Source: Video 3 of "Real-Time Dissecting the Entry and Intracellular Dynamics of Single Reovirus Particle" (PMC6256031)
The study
The authors label a non-enveloped fish reovirus, Scophthalmus maximus reovirus (SMReV), with quantum dots and follow single particles in living grass carp fin (GCF) cells, to study how the virus enters and moves inside its host cell.

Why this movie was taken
It is one of two single-colour tracking movies of virus particles in different regions of the cell; this one is from the central cytoplasm. Biotinylated virus was bound to cells in the cold, tagged with streptavidin quantum dots, and imaged live at 25°C on a spinning-disk confocal (100x objective). No inhibitor is mentioned for this movie. Red spots are quantum-dot-labelled virus; no cell structure is labelled. The yellow cross marks the tracked particle and the yellow line is its trajectory, both added by software. Single panel, a strongly enlarged crop. No clock or scale bar is printed; the frame interval is not stated (playback 5 frames/s, 78 frames).

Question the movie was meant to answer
How does a single virus particle in this part of the cell move, in path, direction and speed?

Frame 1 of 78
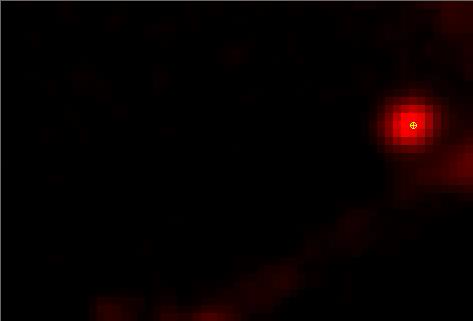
A fish reovirus particle is being followed in the central cytoplasm of a living grass carp fin cell. SMReV is an aquareovirus: a non-enveloped, multilayered protein capsid, roughly 70-80 nm across, around a segmented double-stranded RNA genome. Lacking an envelope, it cannot fuse with membrane. Related reoviruses are typically taken up by endocytosis, and proteases and low pH in endosomes then strip the outer capsid so that a core can penetrate into the cytosol. Crowded cytoplasm slows free diffusion of a particle this size, so long-range transport usually depends on its vesicle being hauled by dynein or kinesin along microtubules, or by myosin on actin. The track should help tell these apart: straight, fast runs suggest motors, while jitter or small loops suggest tethering, confinement or diffusion.

At this moment the tracked virus is a single compact, bright quantum-dot spot whose size is set by optical blur, so it could be one virion or several sharing a vesicle. It has no trajectory yet, so its motion is still unknown. The fainter, diffuse signal nearby is probably out-of-focus labelled virus or cell background. With membranes and cytoskeleton unlabelled, neither an enclosing endosome nor a track can be confirmed.

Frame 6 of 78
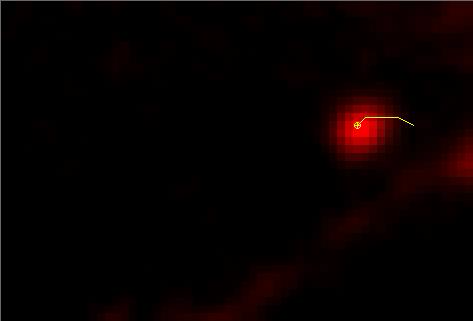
The virus is moving in one persistent direction, which suggests that it is being carried rather than drifting freely. All five steps take it the same way, with no reversal, and together they move it about one spot-width. The fainter labelled patches beside it flicker but stay roughly in place, so the whole cell is not simply sliding. The small bends in the track are only about one camera pixel and need not be real turns.

A likely explanation is that a motor, dynein or kinesin, is hauling a virus-containing vesicle along a microtubule; myosin on actin remains possible. Five steps are too few to rule out a chance run of diffusion or local cytoplasmic flow. The spot stays compact and bright, so the quantum dots travel together, as expected if the labelled cargo is intact. With no nucleus, scale or frame interval shown, neither inward versus outward transport nor speed can be assigned.

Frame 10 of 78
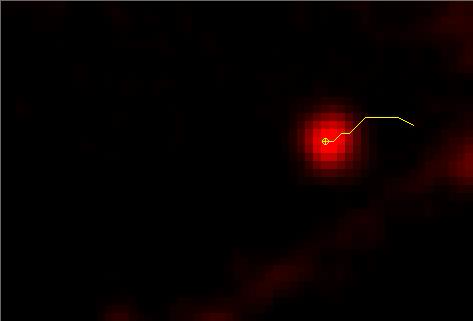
The virus is still being carried forward. Its four new steps continue the same general heading, making nine in a row without a reversal or a clear stop. Free diffusion would be expected to backtrack over that many steps, so a chance run is now less likely and motor-driven transport more so. Slow directed flow of the cytoplasm remains possible, although the dim labelled patches nearby are not swept along.

Progress is a little slower and less even, about one camera pixel per frame against about one and a quarter before, with the last two steps the shortest. The course has bent to one side by roughly fifteen degrees. The spot itself makes this bend over several frames, so it is probably real, while the fine staircase reflects whole-pixel tracking. A vesicle following a curved microtubule or switching filaments could produce it. The new heading roughly parallels the faint labelled band beside it, perhaps because both follow the cell's local organisation, but the band's identity is unknown.

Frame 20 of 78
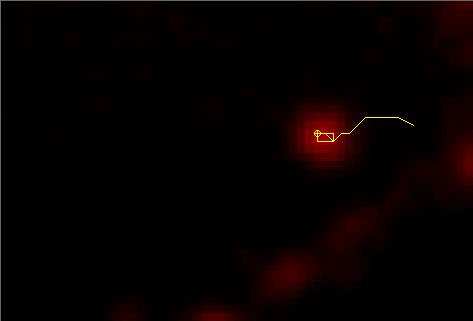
The virus's run has ended, and its vesicle now shuttles over a short stretch, ending only about one camera pixel from where it stood ten frames ago; the nine steps before carried it about eleven. It first sits nearly still and edges onward, then slips back almost two camera pixels along its path and returns to the same forward point. The spot itself makes this trip smoothly over several frames, so the reversal is real and not just whole-pixel tracking. Runs, pauses and reversals are typical of vesicles carrying opposing motors, and appear even with purified dynein and kinesin (PMC10662051). An elastic tether, or a filament sliding beneath the vesicle, would also fit. A back-and-forth stroke makes steady cytoplasmic flow a weaker explanation for the earlier run.

The labelled virus also dims to less than half its signal soon after it stops and recovers only slightly, while neighbouring patches do not fade with it. It has probably drifted slightly in depth, or some of its quantum dots are blinking; unequal blinking could also add to the apparent back-and-forth. The fading alone is not evidence of uncoating.

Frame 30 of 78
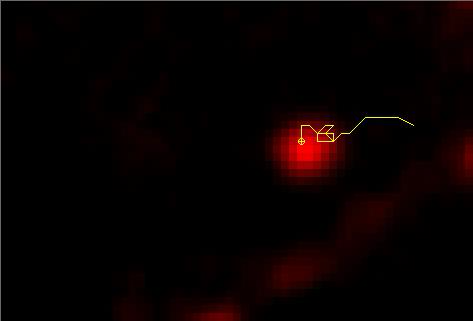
The virus has not resumed its run; its vesicle repeats the short back-and-forth and then wanders more widely, as if loosely tethered or caged by the cytoskeleton. It slips back nearly two camera pixels to about the same point along its course as before, but displaced to one side of its earlier path. It then returns, advances about two pixels beyond its previous limit, pauses, and swings sideways by nearly three pixels toward the neighbouring compartments. The spot itself makes all these moves. Net gain is only about two pixels forward and one and a half sideways in ten frames, and the explored patch has widened.

A second back-stroke of similar length favours opposing motors or an elastic tether, but confined diffusion remains possible. The sideways swing does not fit sliding along one straight filament; the vesicle may have swung on a tether, changed filaments, or ridden a filament that itself moved.

The labelled virus also brightens strongly midway, while its neighbours do not. This recovery argues against the earlier fading being permanent loss of quantum dots, and favours a return toward focus or the end of blinking. It tells us nothing directly about uncoating.

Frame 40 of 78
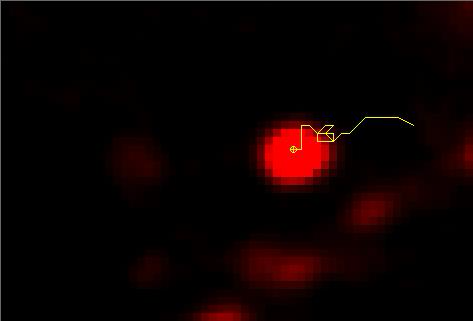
The virus has settled into a tighter hold, as if its vesicle were anchored or its motors disengaged or stalled. It makes one last short shift, about one camera pixel forward and less than one sideways, then stays within about one pixel for roughly eight frames. The previous interval's wandering covered several pixels, so looser confinement has given way to near-immobility. Tethering to actin, trapping in a dense cytoskeletal mesh or balanced opposing motors could all produce this; the track alone cannot choose.

The labelled virus keeps brightening until its centre saturates, and several neighbouring patches sharpen or appear as well, including a faint one ahead of it. A shared change points to a shift of focus or cell height, perhaps with less blinking on the virus itself. Other virions joining the vesicle could also add signal, but no second spot is seen merging with it.

One neighbouring patch resolves into two lobes nearly a spot-width apart, probably two virus-containing compartments lying side by side. The faint spot ahead has begun to shift onward and sideways while the virus is still held.

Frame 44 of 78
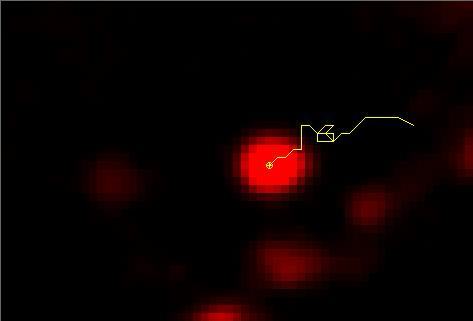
The virus has been released from its hold and is moving again, and a second cargo is moving too. After one more nearly still frame it takes three successive steps onward without reversing, about three camera pixels forward and one sideways in total, continuing away from its starting point. The fainter labelled spot ahead of it covers a similar distance over the same frames, but it set off about two frames earlier and slants more to one side. The patches on the other side stay roughly in place, and the two-lobed one draws in toward a single rounder shape.

Near-simultaneous movement makes fully independent motor hauling less certain here. Both cargoes could be riding a filament that is itself sliding or bending, or drifting with a local cytoplasmic flow. The different start and heading argue against a rigid link or one small shared compartment. Separate motors carrying two vesicles remain possible, although the similar timing would then be partly coincidence. Three steps cannot decide. The tracked spot stays compact and saturated, with no visible loss of label.

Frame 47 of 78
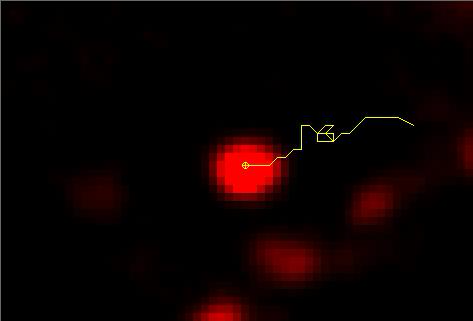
The virus is now in a second sustained run, this time straighter. It takes three more steps of about one camera pixel each along a nearly constant heading, making six since its release without a pause or reversal. That pace is close to the later part of its first run, before the long hold. Run, stall and renewed run in the same overall direction fits a vesicle whose motors stall or detach and then re-engage, which strengthens the case for motor transport without identifying the motor.

The faint labelled spot ahead also keeps advancing, but it veers more to one side and covers roughly two pixels forward, while the patches on the other side barely move. This difference weakens the idea that both are rigidly joined or share one small compartment. Separate hauling, a bending filament or uneven local flow could each explain it. The faint spot is diffuse and dimming, so its exact course is uncertain.

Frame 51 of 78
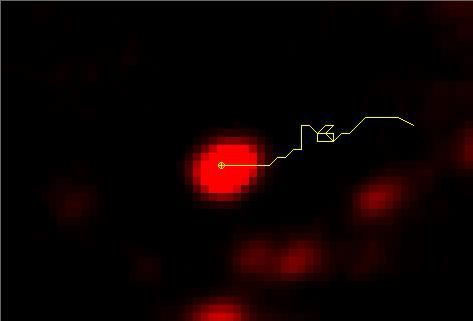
The virus's second run continues almost dead straight but is losing speed. The track shows one held frame, yet the spot itself keeps moving through it, so the hold is rounding and not a motor stall. Overall the virus covers about two and a half camera pixels in four frames, little more than half its pace just before, with the last step the shortest. It has gone about six pixels with almost no sideways step, which fits a vesicle on a straight stretch of filament. Fewer engaged motors, crowding or a rising opposing load could slow it.

The faint labelled spot ahead has covered a similar distance, about three pixels, mostly in one late jump and still veering slightly sideways. That keeps a shared filament or local flow possible, but its uneven timing argues against rigid coupling. Labelled patches on the other side do not follow, so the whole cytoplasm is not streaming.

One of those patches again resolves into two spots, about as far apart as before it drew together. Two neighbouring virus-containing compartments are probably approaching and parting repeatedly, though focus and blinking could alter how well the pair is resolved. The tracked spot becomes slightly oblique but remains saturated, so more than one virion cannot be excluded.

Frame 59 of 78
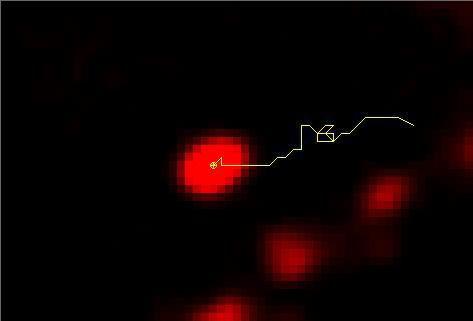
The virus's second run has stalled. For about five frames it gains only half a camera pixel and sits slightly to one side of its line, then eases back to that line and begins to edge forward again, gaining about one pixel by the end. Nothing carries it backward along its path. Slowing into a stall fits stop-and-go motor transport, with the vesicle held by a tether, an obstacle or opposing motors.

The faint labelled spot ahead does the opposite: it speeds up, covering several more pixels faster than the virus has yet moved, then dims and is lost as it nears the edge of the view. This decoupling further weakens a shared compartment or rigid link, and a shared moving filament becomes harder to sustain.

The neighbouring pair has converged again. The dimmer spot moves toward its nearly stationary partner, opposite to the virus's run, until the gap, about five pixels at the start, can no longer be resolved and the two look like one spot. Opposing movement argues against uniform flow. The compartments may have docked or fused, as endosomes do in other cells, but overlap within optical blur would look the same, and this pair has drawn together and parted before.

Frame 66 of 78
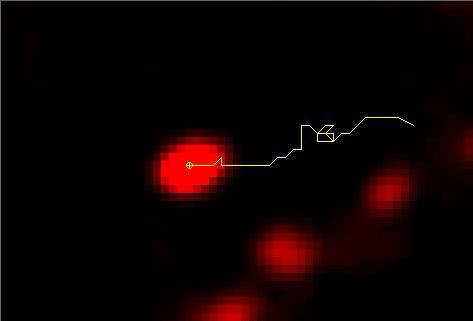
The virus is creeping forward again along the line of its second run, as if its vesicle never left that filament. It gains about three camera pixels in seven frames, always onward with almost no sideways movement, at less than half the pace of its earlier runs. The spot itself moves in two small advances with a near-halt between them, so the creep is not a steady glide. Motors working against a tether, crowding or opposing motors could produce such hesitant progress. Slow sliding of the filament or local drift is also possible, since three pixels are few.

The neighbouring compartments that converged still look like one spot, but it is not settled. It stretches across the virus's heading for several frames, then its long axis turns abruptly by roughly a right angle, and it remains slightly elongated. Two overlapping compartments rearranging within optical blur would explain this readily; a single fused vesicle changing shape remains possible.

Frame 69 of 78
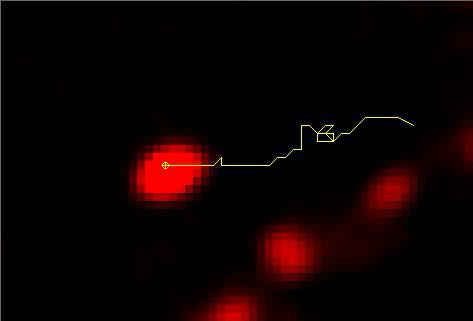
The virus speeds up at the end of this interval, as if its vesicle's motors have overcome whatever was slowing them. It advances about three camera pixels in three frames, as far as the previous creep took it in seven. The first two steps are still short, and the third is about one and a half pixels, so the release comes mainly in the last frame. The track's hold and double step exaggerate this change, but the spot itself shows it too.

The general heading is unchanged, although the spot's body slips a little under one pixel sideways toward its neighbours, which the track does not register. The path may therefore be slightly less straight than drawn. Re-acceleration along nearly one line fits renewed motor hauling, but one fast step is little evidence, and a sliding filament remains possible. The neighbouring compartments, including the converged pair, stay in place, so broad cytoplasmic flow is not carrying the virus.

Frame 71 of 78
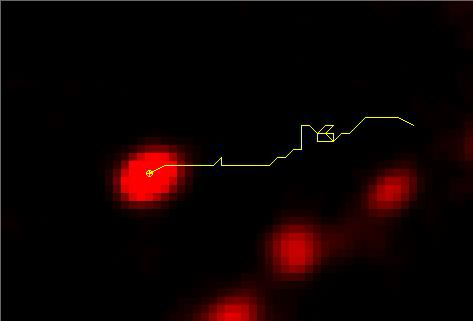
The virus is being carried forward faster than in its second run, at about the pace of its first, and its path now bends gently toward the neighbouring compartments. The track gains two camera pixels forward and one sideways in a single step, then records a hold. The spot's body advances in both frames, by about one and a half and then one pixel, so the recorded hold is a centring artefact and not a stall of the motors.

The sideways step is in the direction the spot's body had already begun to slip, which supports a small real change of course. A vesicle following a curved filament, or beginning to switch tracks, could produce it; a filament shifting sideways with its cargo is also possible.

The converged neighbour becomes nearly round and edges about one pixel the opposite way, while the other compartments stay put. That shift is near the measurement limit, but nothing nearby is swept along with the virus, so local transport remains a better explanation than broad flow.

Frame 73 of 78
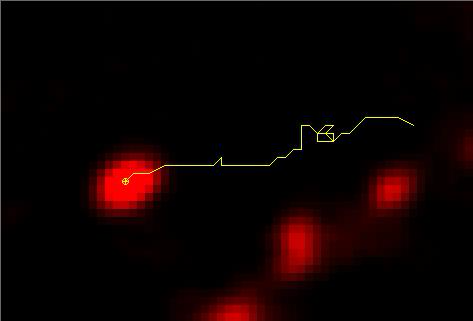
The virus is still being carried at run pace, and the bend in its course now looks real. The track gains about three camera pixels forward in two frames and takes a second sideways step toward the neighbouring compartments, making two in the same direction since the bend began, with no return. The earlier sideways shift during the stall reversed, as jitter would. The spot's body moves the same way, by two to three pixels forward and about one sideways. A vesicle following a curving microtubule, or one that has switched filaments, fits this well; a filament bending with its cargo cannot be excluded.

The other labelled compartments do not travel with it, so broad flow remains unlikely. The converged neighbour stretches again, roughly across the virus's heading. This could be a vesicle deforming, but it weakens the case for completed fusion, since two compartments sitting within optical blur would also stretch and round up repeatedly.

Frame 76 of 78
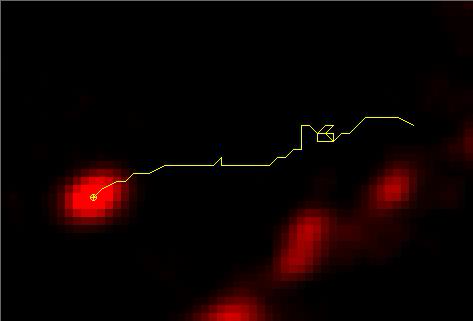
The virus is still being hauled at full run pace, and its course is bending further toward the side of the neighbouring compartments. In three frames it gains about four camera pixels forward and two sideways without a hold or reversal, and the spot's body moves by a similar amount, so this is not just centring error. Its path has now taken four sideways steps the same way since the bend began, and the last two come back to back, so the curve is tightening. A motor-driven vesicle following a curved microtubule, or one crossing onto an angled filament, fits best; a filament bending with its cargo is still possible.

The converged neighbour stays elongated but tilts, its far end swinging one to two pixels opposite to the virus's run while its near end barely moves. Two closely apposed compartments shifting past each other would look like this, further weakening completed fusion, although a single vesicle being stretched or turned would too. The other labelled compartments stay in place.

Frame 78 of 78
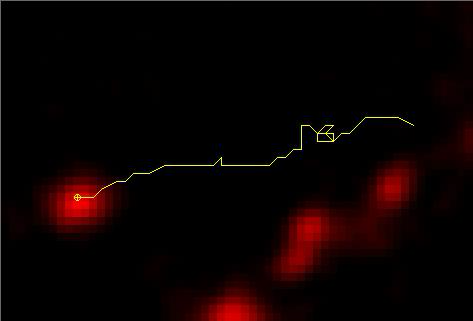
The virus is still moving forward as the movie ends, but it slows in the last frame. The track gains about two camera pixels forward and then records a hold; the spot's body moves about one and a half and then half a pixel, so it slows without stopping. The body also drifts nearly one pixel further toward the side of the neighbouring compartments, so the bend continues although the track takes no sideways step. One slow frame cannot show that the motors have stalled.

The labelled virus, which has been fading since its last run got under way, now dims sharply while its neighbours do not, probably through drift in depth or blinking; this is not evidence of uncoating.

The converged neighbour now shows two lobes again, which argues against completed fusion and favours two compartments touching or lying close together.

Overall, the virus has gone about forty pixels in one general direction through runs, holds and a slow creep, while its neighbours crept a few pixels the other way. Intermittent motor transport of a virus-containing vesicle explains this best, but the motor, filament and true speed remain unknown.

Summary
A non-enveloped reovirus is too large to diffuse far through crowded cytoplasm, so after endocytosis it usually depends on its vesicle being hauled along the cytoskeleton. Here the labelled virus crosses part of the central cytoplasm in stop-and-go fashion. It runs forward in frames 1-10, then stays confined until about frame 41: it shuttles back and forth twice over about two camera pixels, wanders a little more widely, then becomes nearly immobile from about frame 32. A second run starts at frame 41, slows after frame 47 and stalls by frame 51. The virus creeps onward along the same line from about frame 57, then makes its fastest run from about frame 68, bending gently, and slows only in the last frame. Its net displacement is about 43 pixels. Neighbouring labelled compartments do not travel with it; they creep a few pixels the other way, so broad cytoplasmic flow is unlikely. Intermittent motor transport of a virus-containing vesicle fits best. Brightness changes probably reflect focus or blinking and say nothing about uncoating.

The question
The movie answers this partly. The path is clear: directed runs in one general direction (frames 1-10, 41-51 and 68-78), separated by confinement (10-41), a stall (51-57) and a slow creep (57-68). Within the runs displacement grows in proportion to time, as for directed motion; in the long confinement it does not. Backward strokes reach about two pixels and occur only in the confinement. Relative speed is also clear: on average about 1.2, 0.9 and 1.35 camera pixels per frame in the three runs, mostly under half that in the creep, and near zero in holds. True speed cannot be given without a scale and frame interval. With no nucleus or cell edge marked, inward and outward transport cannot be separated. Neither motor nor filament is identified, and one spot may hold several virions.

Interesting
1. Two neighbouring labelled compartments are resolved side by side at about frames 37-41, draw together, part again by frame 51, look like one spot by frame 59, and show two lobes at frame 78. This looks like repeated contact without lasting fusion, though overlap within blur and focus changes are possible. Confidence in lasting fusion is low. Two-colour virus with endosome markers, imaged in three dimensions, would test it.

2. A fainter labelled spot ahead sets off about two frames before the virus's second run, on a more slanted path, then speeds up while the virus stalls. This argues against a rigid link; a shared local disturbance or filament network could still start both. Confidence is low, because the spot is diffuse and is lost near the edge of the view. Labelled microtubules and actin would show whether they share a track.

3. During its confinement the virus slips back almost two pixels and returns, twice, to similar points along its course. Vesicles driven by purified dynein and kinesin also pause and reverse, apparently through a transient tug-of-war (PMC10662051); a tether, a moving filament or unequal blinking could also contribute. Confidence is moderate to high for the movement, low for the cause. Faster, unsaturated imaging, with nocodazole or dynein or kinesin inhibition, would test this.

